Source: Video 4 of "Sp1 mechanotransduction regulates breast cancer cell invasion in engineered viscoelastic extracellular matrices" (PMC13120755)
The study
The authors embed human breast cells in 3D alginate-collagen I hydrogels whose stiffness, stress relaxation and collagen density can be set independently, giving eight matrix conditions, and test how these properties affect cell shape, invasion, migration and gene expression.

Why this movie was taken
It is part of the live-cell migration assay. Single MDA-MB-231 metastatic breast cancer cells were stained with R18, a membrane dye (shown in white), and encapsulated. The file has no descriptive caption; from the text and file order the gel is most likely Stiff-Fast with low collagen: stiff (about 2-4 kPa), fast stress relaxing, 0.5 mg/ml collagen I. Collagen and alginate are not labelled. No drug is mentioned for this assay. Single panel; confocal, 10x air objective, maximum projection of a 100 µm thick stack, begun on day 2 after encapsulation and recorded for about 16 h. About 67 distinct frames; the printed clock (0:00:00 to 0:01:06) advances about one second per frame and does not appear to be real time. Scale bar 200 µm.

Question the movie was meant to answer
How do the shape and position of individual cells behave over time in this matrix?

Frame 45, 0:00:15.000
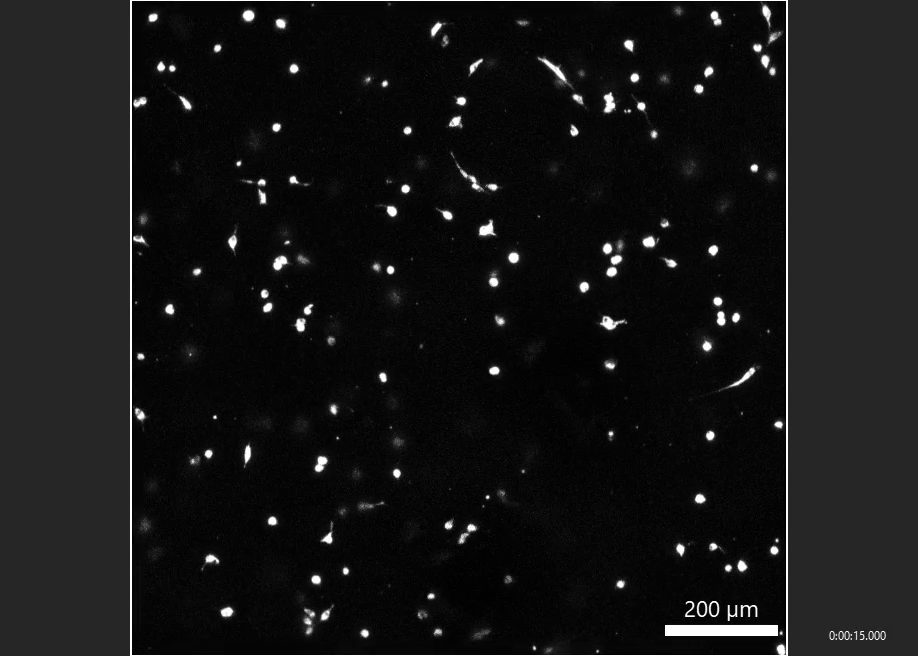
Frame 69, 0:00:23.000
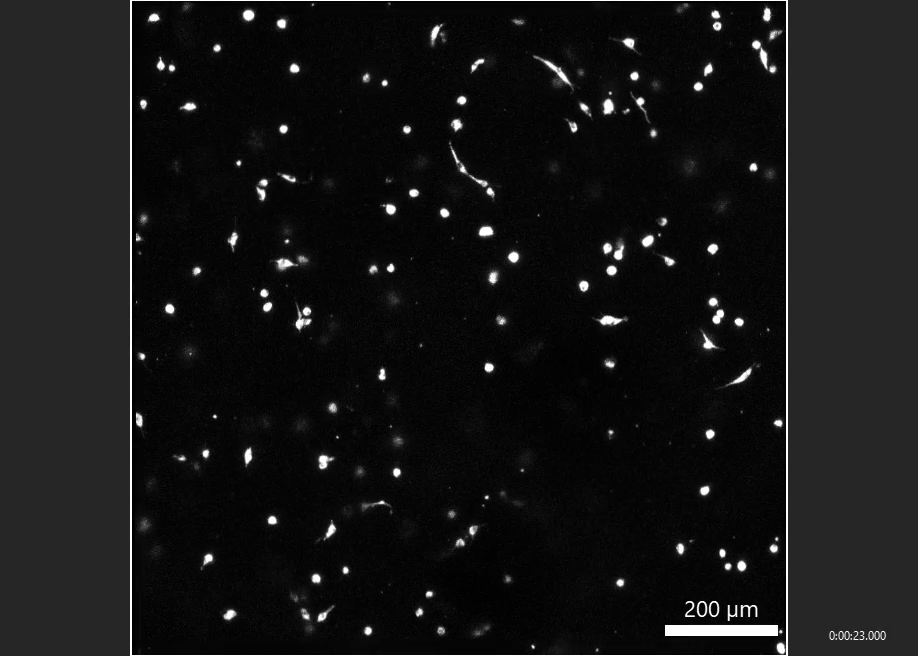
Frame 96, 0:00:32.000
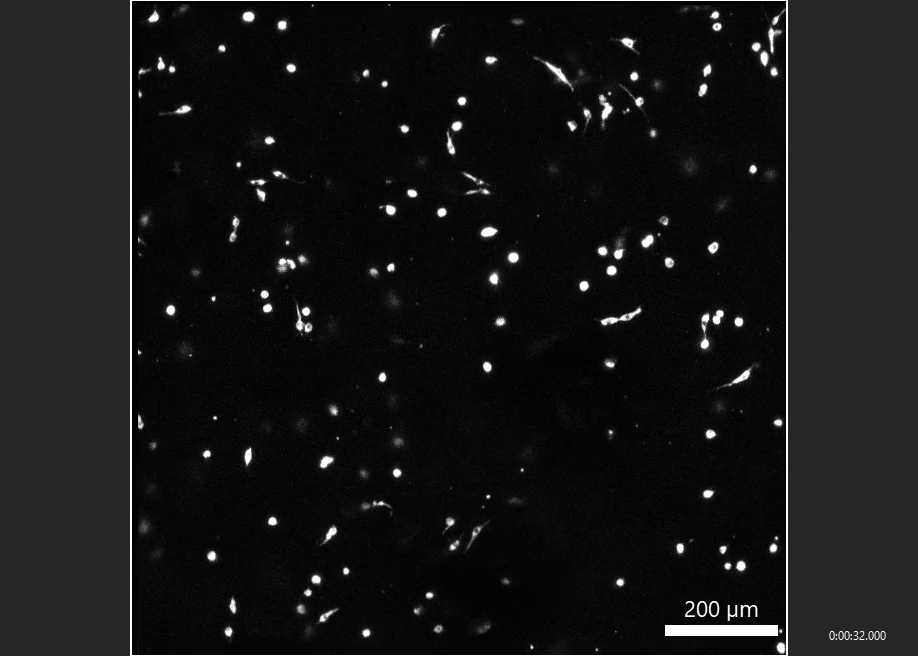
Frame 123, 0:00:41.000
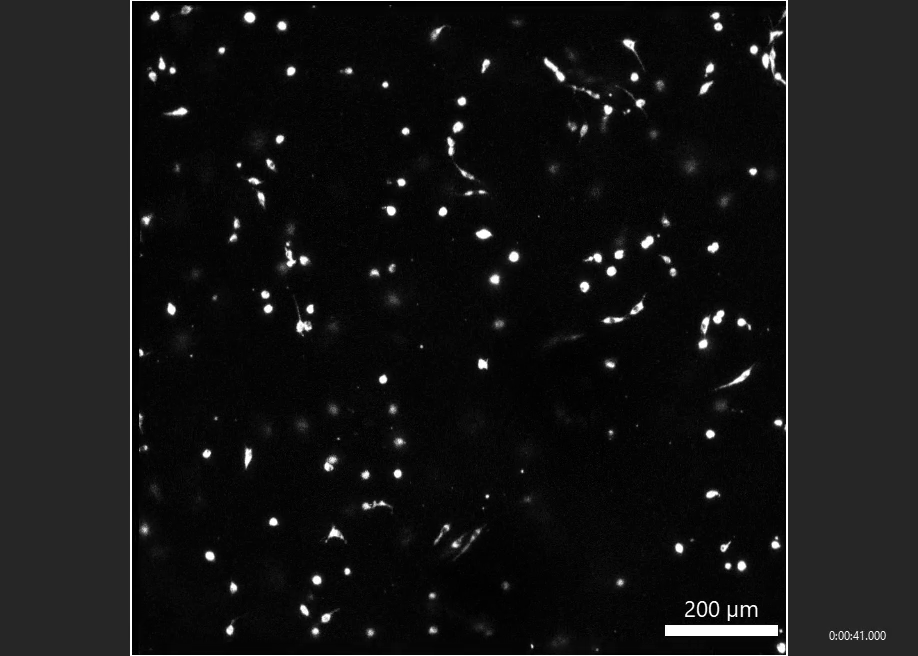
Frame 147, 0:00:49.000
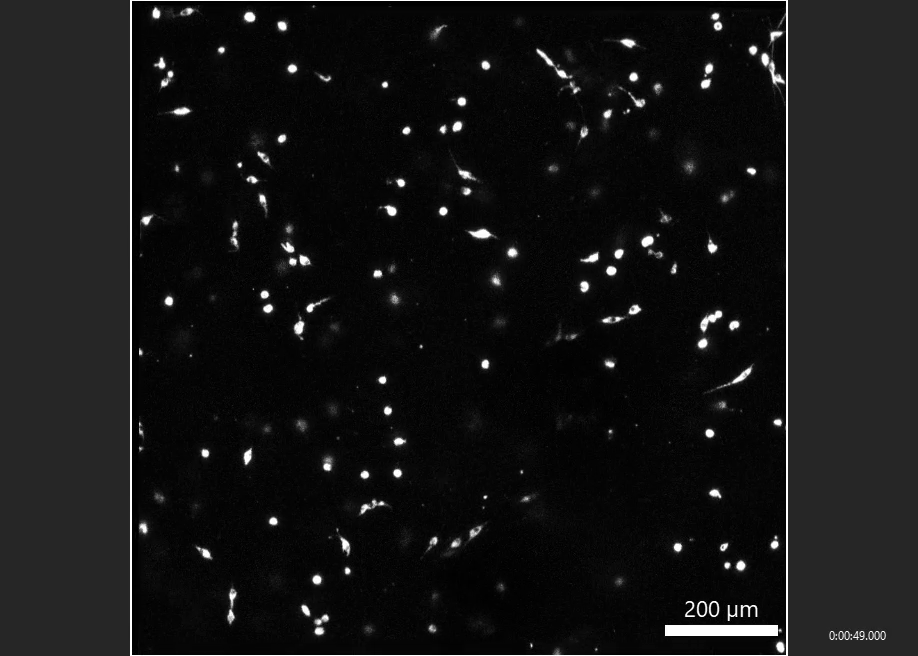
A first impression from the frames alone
The same curved line is occupied, vacated and occupied again. Seen: cells form a curved strand by frames 51-79. It parts around frames 85-91, leaving a visible gap for several sampled frames. Bodies lie along nearly the same arc again around frames 123-141, and a curved tail with in-line bodies is present at frames 158-186. Inference: re-use after a gap suggests a lasting path, such as a plastically opened channel or compacted collagen, more than continuous cell-cell attachment. Neither gel component is labelled, and a thin out-of-focus process could have bridged the gap throughout.

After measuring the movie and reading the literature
Cancer cell goes back along an emptied path
In a 3D gel a breast cancer cell crept up a curved path, left part of it dark for about two to three hours, then rounded and seemed to divide, and one of the two resulting cells went back down nearly the same path; one more cell in the same movie did much the same, but why is untested.

The cause of this behaviour is untested: the gel is unlabelled, depth is projected away, DNA is not stained and divisions were not counted. A movie-wide test for a preference for visited ground was null. What follows is two selected events.

Seen. A curved line about 98 µm long carried no dye at first, was filled at k16-28, and over its upper 10-45 µm fell to background at k34-39 (8.9-10.6 grey levels against 8.5 on random arcs). It filled again at k41-45. Points 15-40 µm along were dark for roughly 2-3 h, with time inferred from the stated 16 h. A thin tail seen later in the same place shows that a similar visible bridge would have been caught. Drift and splices do not explain it.

The cell that had slid up the arc rounded, became two bodies at k40, and one went back down to join the lower cell, which was also reaching up. This looks like a division. A second cell in the same movie withdrew a protrusion; its line went dark for about 1.5 h, the cell became two bodies, and one moved up the old line within 1.6 µm of it at k40-45. So in 2 of 2 pairs examined, one of two products (2 of 4 bodies) went back along a mother's line. Both pairs were picked because they show re-use, so this is not a rate. Video 2 may hold another, unmeasured.

Inferred. A guide left in the gel is the leading explanation, at about 40%, with a plastically opened channel at about 25%. MDA-MB-231 do leave lasting channels in plastic alginate-based gels (PMC6175826). Against it, the return ran 4-6 µm to one side, about a strand width, and a straight chord fits nearly as well. Cells waited at both ends, so contact-seeking between neighbours could give the same route. Retraction fibres too thin to see and a pre-existing collagen bundle remain open. The random-shift comparison suggested by the first reader was positive even in Video 1, probably the soft-slow gel, so it does not support guidance; nor is the share of revisited pixels raised in this movie.

The source paper reports speed, MSD and cycling protrusions, not path re-use or division, in the text read and in Fig. 3. Track re-use is a known kind of event (PMC12716403). What is left as new is the order of events, emptying, apparent division and return, in two pairs. Scoring every division in the eight movies would show whether it is more than chance.

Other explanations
1. Attraction or contact-seeking between neighbours, about 25%. For: processes extend together at k40-42, the returning cell joins the lower cell, and in the second pair the body ends on the neighbour the protrusion had pointed at; a straight route would overlap the old one. Against: in the arc the gap persisted for hours before either side reached out.
2. Retraction fibre or membrane thread too thin to see, about 15%. For: known 2D shape memory through mitosis (PMC7614879); a fibre far below the 1.74 µm pixel could be invisible. Against: gap at background although a thin tail is detected later.
3. Pre-existing collagen bundle or gel defect used twice, about 15%. For: collagen is fibrillar and unlabelled; "dark" before use does not mean absent. Against: nothing direct.
4. Continuous visible strand, artefact (drift, splice) or two depths overlaid in projection, together about 5%. Drift and splices excluded; gap at background; depth overlap cannot be tested.

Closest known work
NEAREST: PMC6175826 (opened): MDA-MB-231 in plastic alginate-containing networks open channels with protrusions; channels last, including 3 h after lysis. Same: cell line, alginate-based gel, durable path. Differs: labelled gel; the passages read do not follow a daughter going back.
PMC12716403 (opened): MDA-MB-231 microchannels in collagen over days; its discussion credits Friedl and colleagues with track re-use. Same: re-use as a class. Differs: pure collagen, multicellular networks.
PMC4872764 (opened): MDA-MB-231 and HT1080 in collagen; protrusion-made microtracks shape division. Differs: concerns division mode and axis in the passages read.
PMC7614879 (opened): on 2D, daughters respread along retraction fibres into the mother's footprint; oncogenic Ras weakens this. Differs: 2D respreading, not migration along an emptied path.
PMC8257581 (opened): epithelial cells on printed lines leave footprints that attract them back. Differs: 2D/1D, division blocked.
LEFT AS NEW: two anecdotal pairs in which the return follows an apparent division, in an alginate-collagen gel.

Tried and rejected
All measurements that went against the reading or failed to support it:
- Exact superposition: not found; 4-6 µm offset, chord nearly as good.
- Movie-wide mirrored-pixel test: null in the main movie (0.006, CI -0.006 to 0.017), Video 1 (0.005, -0.000 to 0.010) and Video 2 (-0.009, -0.025 to 0.009); small excess in Video 3 (0.016, 0.008 to 0.024) and Video 8 (0.030, 0.016 to 0.044), where protrusions cycling in place would suffice. The test was not checked on the arc, so its null is weak evidence.
- Share of vacated pixels revisited: main 0.38, Videos 1, 2, 3, 8: 0.37, 0.23, 0.42, 0.51; the main movie is not raised.
- Random-shift overlap: above chance in all five (main 4830 v 1722 px) but also in Video 1 (1382 v 221), probably Soft-Slow, so it shows cells staying near home, not guidance.
- Re-visit search: recovered the arc (109 µm component) as a positive control, but of three further main regions viewed only one was a like case; 92 elongated components were listed and most were not viewed.
- Continuous thin bridge: rejected at this sensitivity. Drift and splices: rejected.
- One of two bodies in each pair did not take the old line at first.
- Divisions were never counted.

